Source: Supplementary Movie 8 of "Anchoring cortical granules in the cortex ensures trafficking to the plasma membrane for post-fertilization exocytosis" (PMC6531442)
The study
Cortical granules are small vesicles (about 200 nm) in the egg that release their contents, including the enzyme ovastacin, by exocytosis after fertilization. The authors image them in live and fixed eggs from transgenic mice and test the roles of MATER, a maternal protein of the subcortical maternal complex, and of non-muscle myosin IIA.

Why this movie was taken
It follows granules over time in ovulated eggs from Mater Null females, which lack MATER; a companion movie shows eggs from heterozygous (Mater Het) females. Red is ovastacin-mCherry, the cortical granule marker; no other structure is labelled. Eggs were stimulated with SrCl2, which activates them without sperm, to trigger exocytosis. Live confocal imaging, single panel, one whole egg in the centre and parts of others at the edges. Z-stacks were taken every 10 min; the printed clock runs from 0 to 100 min. Whether each frame is one section or a projection is not stated. Scale bar 20 µm.

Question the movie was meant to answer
In eggs without MATER, does the ovastacin-mCherry signal change after stimulation, and if so when and where in the egg?

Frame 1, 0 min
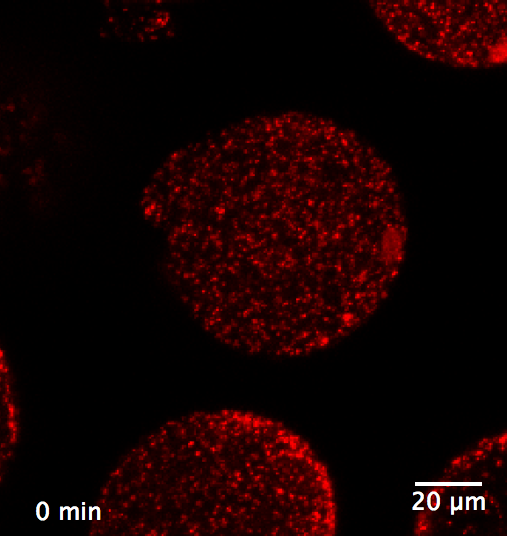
These are ovulated mouse eggs, normally arrested in metaphase II, and ovastacin-mCherry marks their cortical granules. In normal eggs, granules move outward during maturation and dock beneath the plasma membrane, leaving a granule-poor domain over the spindle. At fertilization, calcium oscillations drive their exocytosis, and the released ovastacin cleaves ZP2 in the zona pellucida, preventing further sperm binding. Strontium induces similar oscillations without sperm. These eggs lack MATER, part of the subcortical maternal complex, so the experiment asks whether their granules can still reach the membrane and be secreted.

At the start, the eggs are well stocked with granules, but many are in the wrong place. In the central egg, puncta fill the whole profile, and the edge is on average no brighter than the interior, with only a patchy rim. In the companion movie, a Mater Het egg at the same clock time has a continuous bright rim around a nearly empty centre. That empty centre also suggests these are single sections rather than projections, so the puncta inside the Null egg are probably deep in the cytoplasm, not on its surface. The egg below has a stronger rim along one side, so cortical enrichment varies between eggs. Individual granules are below the resolution limit, so the larger bright spots are probably clusters. The central egg also has a bulge on one side, possibly a polar body or cortical protrusion, and nearly opposite it a smooth ovastacin-positive patch, about 7 by 12 µm and of unknown identity, just inside the edge. Neither the spindle nor the membrane is labelled.

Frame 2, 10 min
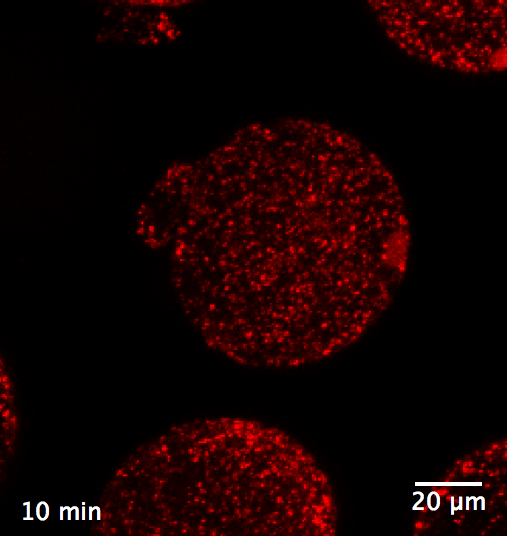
The eggs still hold their granules 10 minutes into the recording, with no clear sign of net secretion. In the central egg, ovastacin-mCherry puncta fill the profile about as densely as before, and the edge shows only short, broken runs of signal. Two bright clusters near its lower margin are no longer evident, but granules could have moved, or the egg could have shifted relative to the focal plane, so this alone does not show exocytosis. Strontium must enter and trigger calcium release before granules fuse, so a lag is plausible; poor docking without MATER would also limit early loss.

The bulge now stands out more, with a sharper notch at its base and puncta mainly around its margin. It could be a polar body or a cortical protrusion, seen better after a slight rotation. The smooth patch opposite persists. In the egg below, the strong rim has become a broader, more punctate zone, which may reflect a different plane rather than secretion.

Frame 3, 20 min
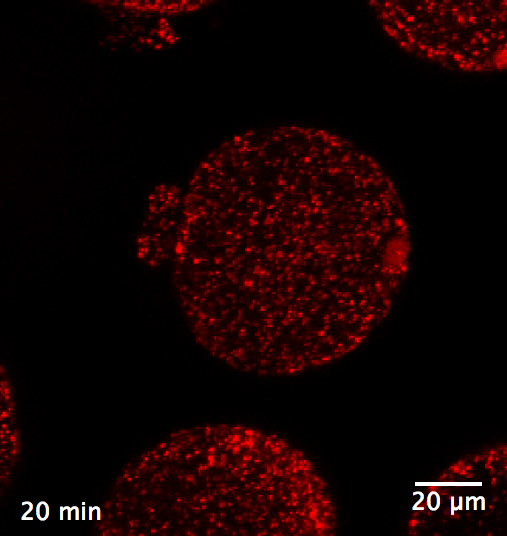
The central egg still holds most of its granules at 20 minutes, so any secretion so far is too small to tell from a change of plane. Ovastacin-mCherry puncta fill the profile, perhaps slightly more sparsely in the upper part, while the edge remains a broken line. The neighbouring eggs also keep their signal, with no consistent loss across them. In the companion movie, the rim of the Mater Het egg falls to less than half between 10 and 20 minutes, so exocytosis is well under way there at a time when the Null eggs show no such loss.

The clearer change is in the bulge: the egg's outline is now rounder beneath it, with puncta along the boundary and a dark gap over part of the junction. The bulge itself has become a looser cluster of puncta. This favours a polar body, probably the first, which often degenerates after ovulation, over a cortical protrusion. Slight rotation could also reveal a separation that already existed, so this is not evidence of division. A similar granular cluster lies outside the egg above.

The smooth patch persists, and a similar one lies near the edge of another egg, making a chance granule clump less likely.

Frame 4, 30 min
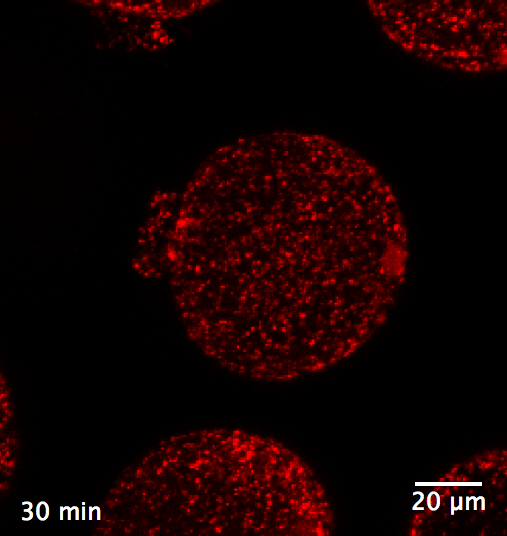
The central egg still retains most of its cortical granules at 30 minutes, with ovastacin-mCherry puncta throughout its profile and a rim that remains thin and broken. Its signal looks at most slightly dimmer, and the neighbouring eggs show no matching loss, so secretion is not yet demonstrable. Calcium rises can fuse only granules close to the plasma membrane, so poorly docked granules would probably stay behind even if strontium has activated the egg; calcium is not reported here, so a weak or late response remains possible.

The puncta form a new pattern, and individual granules cannot be followed across 10 minutes, which fits granules moving in the cytoplasm but also a small shift of the egg. Beneath the probable polar body, a second bright cluster now lies at the egg's edge beside the earlier one. This suggests local clumping or a changed plane rather than release. The body itself persists, with puncta mostly around its margin, and so does the smooth patch opposite.

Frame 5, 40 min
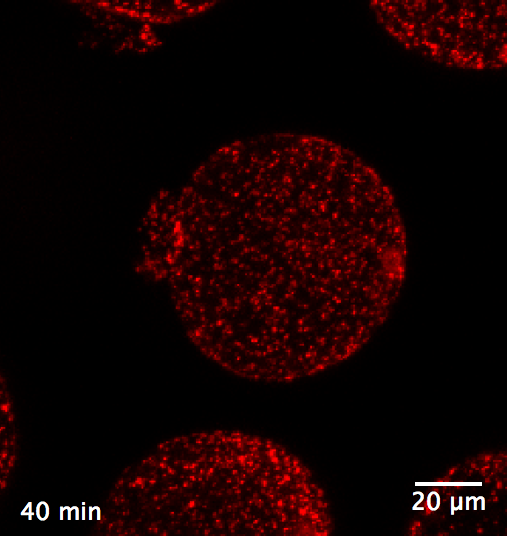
The central egg still keeps most of its granules at 40 minutes. Ovastacin-mCherry puncta remain as numerous as before, although the interior is now about 10% dimmer than at the start. The thin rim has not cleared; on the upper side it has begun to brighten. Neighbouring eggs remain well stocked. In normal ovulated eggs, release begins about 16 minutes after strontium (PMC6310882), and in the companion movie the Mater Het rim has lost most of its signal by this time. The retention here therefore fits granules that cannot reach or fuse with the membrane, although weak activation by strontium would look the same, and losses balanced by a changing plane cannot be excluded. Bleaching or limited secretion could explain the slight dimming.

The other visible change is beside the probable polar body. The two clusters there have given way to one elongated streak, about 9 µm long, and puncta now fill much of the gap, making the junction with the egg less distinct. Slight rotation could overlap the two, but a cortical protrusion is again possible, so the earlier case for a separate polar body is weaker. The smooth patch persists, slightly dimmer, with no sign of dispersal.

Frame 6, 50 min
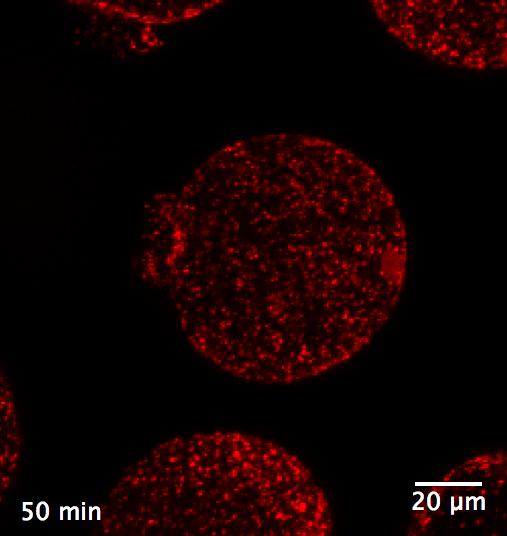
The central egg still holds a large granule store at 50 minutes, but its interior and its edge are now changing in opposite directions. The interior ovastacin-mCherry puncta are about as numerous as at 40 minutes, yet dimmer overall and less evenly spread, with wider dark gaps; the interior signal is about 15% below its starting level. The rim, meanwhile, is brighter and more continuous, most clearly on the upper side. Exocytosis should remove membrane-docked granules first, so a dimmer interior beneath a stronger rim is not its expected signature. Some granules may be moving outward. Bleaching could dim the interior but not brighten the rim, and a plane change could contribute to both. The egg below shows no matching loss.

The bulge has fewer puncta and a less complete outline, while the streak at its base remains. The granular cluster outside the upper egg has also thinned. Both could be degenerating polar bodies, but drift in focus would look similar.

The smooth patch is now more uniform and sharply bounded, suggesting ovastacin-mCherry pooled in one compartment rather than clumped granules; its identity remains unknown.

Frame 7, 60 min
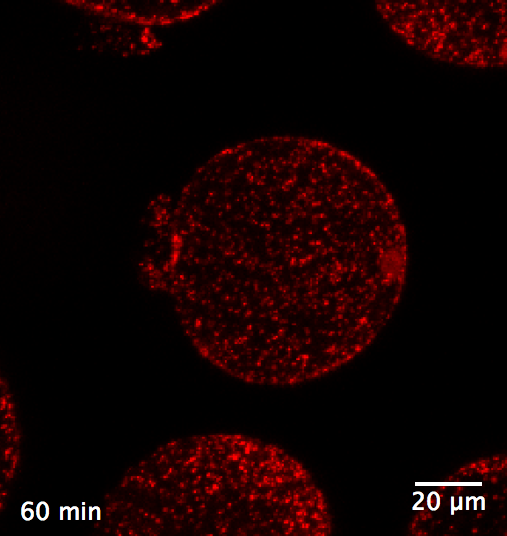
The central egg keeps its granules an hour into the recording, and its cortex is better marked than before. Ovastacin-mCherry forms a thin, more continuous rim, strongest along the upper edge, and the rim is now about 40% brighter than at the start. The interior puncta are about as dense as at 50 minutes and only slightly dimmer, so there is no sudden loss there. Exocytosis should deplete the rim, and in the companion movie the Mater Het rim has almost gone by this time. A strengthening rim could mean that some granules are reaching the cortex without fusing. A plane nearer the egg's equator could also sharpen it, but the egg's diameter in the section has hardly changed since 50 minutes, so this is not an obviously better explanation. Rotation bringing a richer part of the cortex into view remains possible. Neighbouring eggs also retain their signal, and the egg above has a clear cortical rim as well.

The streak beneath the bulge now follows the egg's own curve, with the bulge's puncta gathered into two groups around a dark centre. This again favours a separate polar body. The streak may be granules packed at the egg's edge or, more speculatively, ovastacin trapped in the cleft. The smooth patch is unchanged.

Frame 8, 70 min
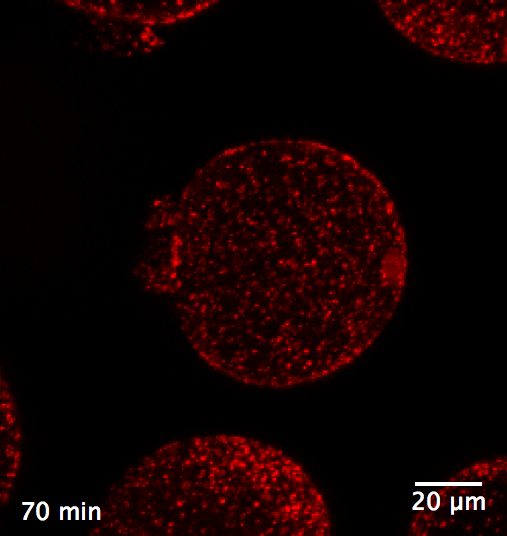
The central egg still retains its cortical granules at 70 minutes, both in the interior and at its edge. Ovastacin-mCherry keeps a thin, nearly continuous rim along the upper and lower margins, and the interior puncta are rearranged but at most slightly sparser. Because this rim persists, granules stranded deep in the cytoplasm cannot be the whole explanation. The rim granules may lie close to the membrane without being docked or ready to fuse, a gap too small to resolve here. Alternatively, interior granules could replace those secreted, or strontium may have activated this egg weakly. Neighbouring eggs also stay well stocked, and the egg below shows no clear loss from its interior.

The streak beneath the bulge is about as long as before, roughly 11 µm, but looks more beaded, which favours a row of granules over my earlier suggestion of ovastacin trapped in the cleft. The smooth patch remains uniform and sharply bounded against the cortex, so its contents are not visibly being released.

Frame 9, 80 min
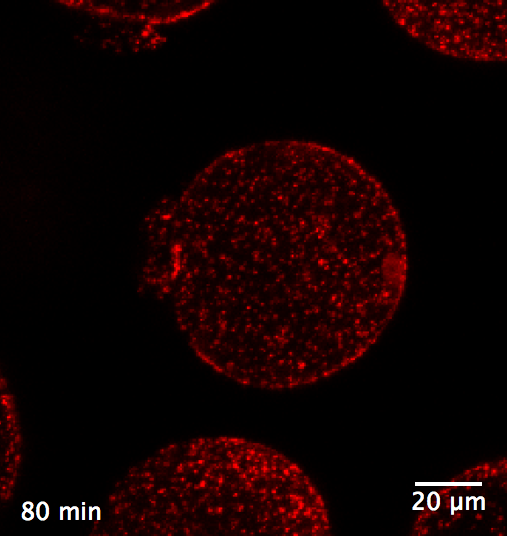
The central egg has still not visibly emptied its cortical granules at 80 minutes. Ovastacin-mCherry puncta fill the interior at similar density, and the thin rim persists along most of the edge. A few bright rim clusters near the smooth patch are weaker or gone, but the rim around them remains. Local secretion is possible, yet sideways movement or a small plane change would look the same. The interior puncta have again rearranged while the rim stayed at about its 70-minute level, so there is no sign of a late wave of granules docking. Neighbouring eggs also keep their signal, making a delayed response shared across the group unlikely so far.

The streak beneath the bulge looks smoother, so its beading at 70 minutes was weak evidence for a row of granules. It has nevertheless stayed at the junction with the egg as a band roughly 10 µm long since 40 minutes, which suggests a stable accumulation of ovastacin-mCherry there rather than a passing clump. The smooth patch remains sharply bounded, perhaps slightly dimmer, with no spread of signal around it.

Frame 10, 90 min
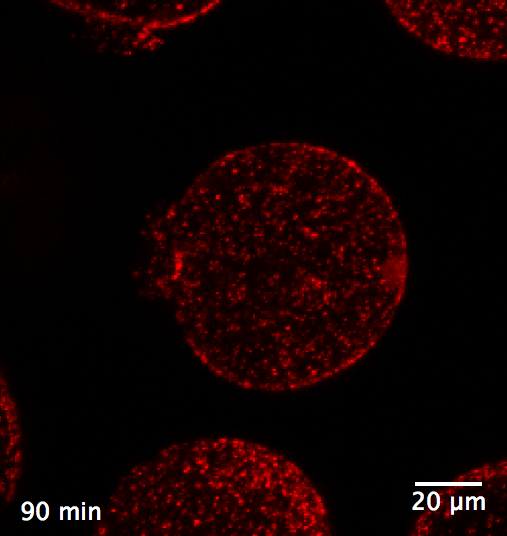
The central egg still retains most of its granules at 90 minutes, with the interior holding roughly three quarters of its starting ovastacin-mCherry signal and the thin rim persisting above and below. The puncta form irregular clumps and short rows with dark gaps through the middle of the egg, but they are no more unevenly spread overall than at 50 or 80 minutes, so there is no progressive clustering. Loss of docked granules would thin the rim first, so this looks more like continued rearrangement than secretion. Granules may be carried by cytoplasmic movement, though a new plane could give the same pattern. Neighbouring eggs keep their signal.

The smooth patch has lost its sharp inner border and blends into the adjoining rim. Its contents could be spreading or its shape changing, but a section grazing its edge would also blur it, and no signal appears outside the egg there. The bulge's puncta are looser and its outline is harder to trace, consistent with a degenerating polar body or a focus change; the short streak at its base remains.

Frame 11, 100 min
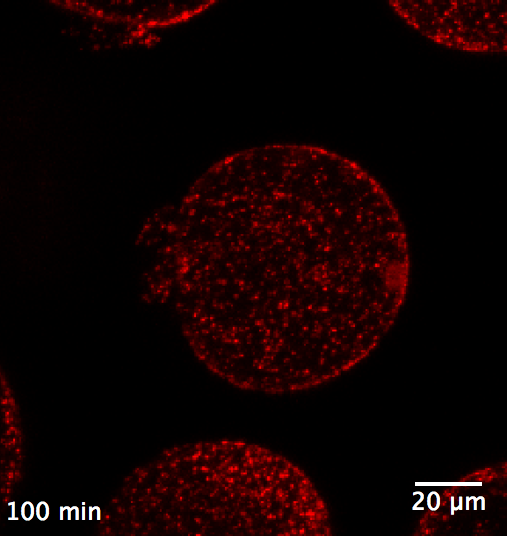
The central egg ends the recording with most of its cortical granules unsecreted. Ovastacin-mCherry puncta are spread fairly evenly through the interior, nearly as numerous as at the start, although the interior signal is about 23% lower. The thin rim persists along most of the edge and is still about 30% brighter than at 0 minutes; neighbouring eggs stay well stocked. Across 100 minutes, then, this movie shows no clear wave of secretion at any site, though bleaching or limited secretion could account for the dimming. In the companion movie, the same stimulus almost empties the Mater Het rim, with the steepest loss between 10 and 20 minutes, so the retention here is abnormal. This fits granules that, without MATER, are not correctly positioned, held or made ready to fuse at the membrane. Weak activation of the Null eggs remains possible because neither calcium nor meiotic exit is reported.

The smooth patch is sharply bounded again, which argues against its contents having spread at 90 minutes. The bulge's puncta again form two groups around a dark centre, and the streak at its base is now a looser cluster, leaving the identity of both unsettled.

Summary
Cortical granules store ovastacin, and calcium rises at egg activation make membrane-docked granules fuse and release it. Ovastacin then cleaves ZP2 in the zona pellucida and prevents further sperm binding. Strontium induces the calcium rises without sperm. In these eggs without MATER, granules remained in large numbers throughout the recording.

At 0 min, ovastacin-mCherry puncta filled the central egg, with an edge no brighter on average than the interior. The puncta rearranged between frames but stayed nearly as numerous to the end. The interior dimmed gradually, by about 15% at 50 min and 23% at 100 min. The smooth patch dimmed by only about 7%, so bleaching may not explain all of the interior loss; a plane change or limited secretion could contribute. The rim strengthened over the same period, mainly from 30 to 60 min, to about 40% above its starting level, and was still about 30% above it at the end. This is the opposite of what emptying of docked granules would produce. Neighbouring eggs kept abundant puncta; in the egg below, a one-sided rim spread into a broader zone without net loss. In the companion movie, a Mater Het egg began with a continuous rim that fell to less than half between 10 and 20 min and was almost gone by 60 min. The contrast fits poor positioning, holding or fusion of granules without MATER, but this movie does not show the cause directly.

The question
In the Null eggs, ovastacin-mCherry shows no large loss after stimulation, and no time or site of secretion can be identified. In Het eggs, the loss is early, starts between 10 and 20 min, and is plainest at the cortex. This agrees with an onset about 16 min after strontium in normal ovulated eggs (PMC6310882). The two movies seem to be displayed differently, with faint signal cut to black in the Het one, so their percentage losses cannot be compared exactly, but the difference in pattern is large. The gradual interior dimming in the Null egg cannot be assigned to secretion without intensity measurements through the whole stack. Failed exocytosis also cannot be separated from weak activation of the Null eggs without calcium or meiotic readouts.

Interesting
1. The rim strengthens in the central egg, and the egg above also has a clear rim from about 40 min, brighter by the end. Some granules may reach the cortex late without fusing. The central egg's diameter in the section changes little after 20 min, so drift toward the equator is unlikely to be the whole cause, but rotation or a shared focus change could contribute. Confidence is low to moderate. Whole-stack cortical-to-interior ratios with a membrane dye, with and without strontium, would test it.

2. A smooth ovastacin-positive patch, about 7 by 12 µm, lies beneath the central egg's cortex throughout, with a similar one in a neighbour until that egg moves partly out of view. Its persistence is clear, its identity unknown. It could be ovastacin held in a swollen compartment or an aggregate. Photobleaching recovery and correlative electron microscopy would distinguish these.

3. Puncta lie at the egg's edge beneath the probable polar body, where a granule-poor domain might be expected, and from 40 to 90 min a streak roughly 10 µm long stays there. The spindle may have moved away, or this domain may form poorly without MATER. The signal is visible, but the interpretation is tentative because the bulge's identity is unsettled. DNA, actin and membrane labelling in Null and Het eggs would test it.

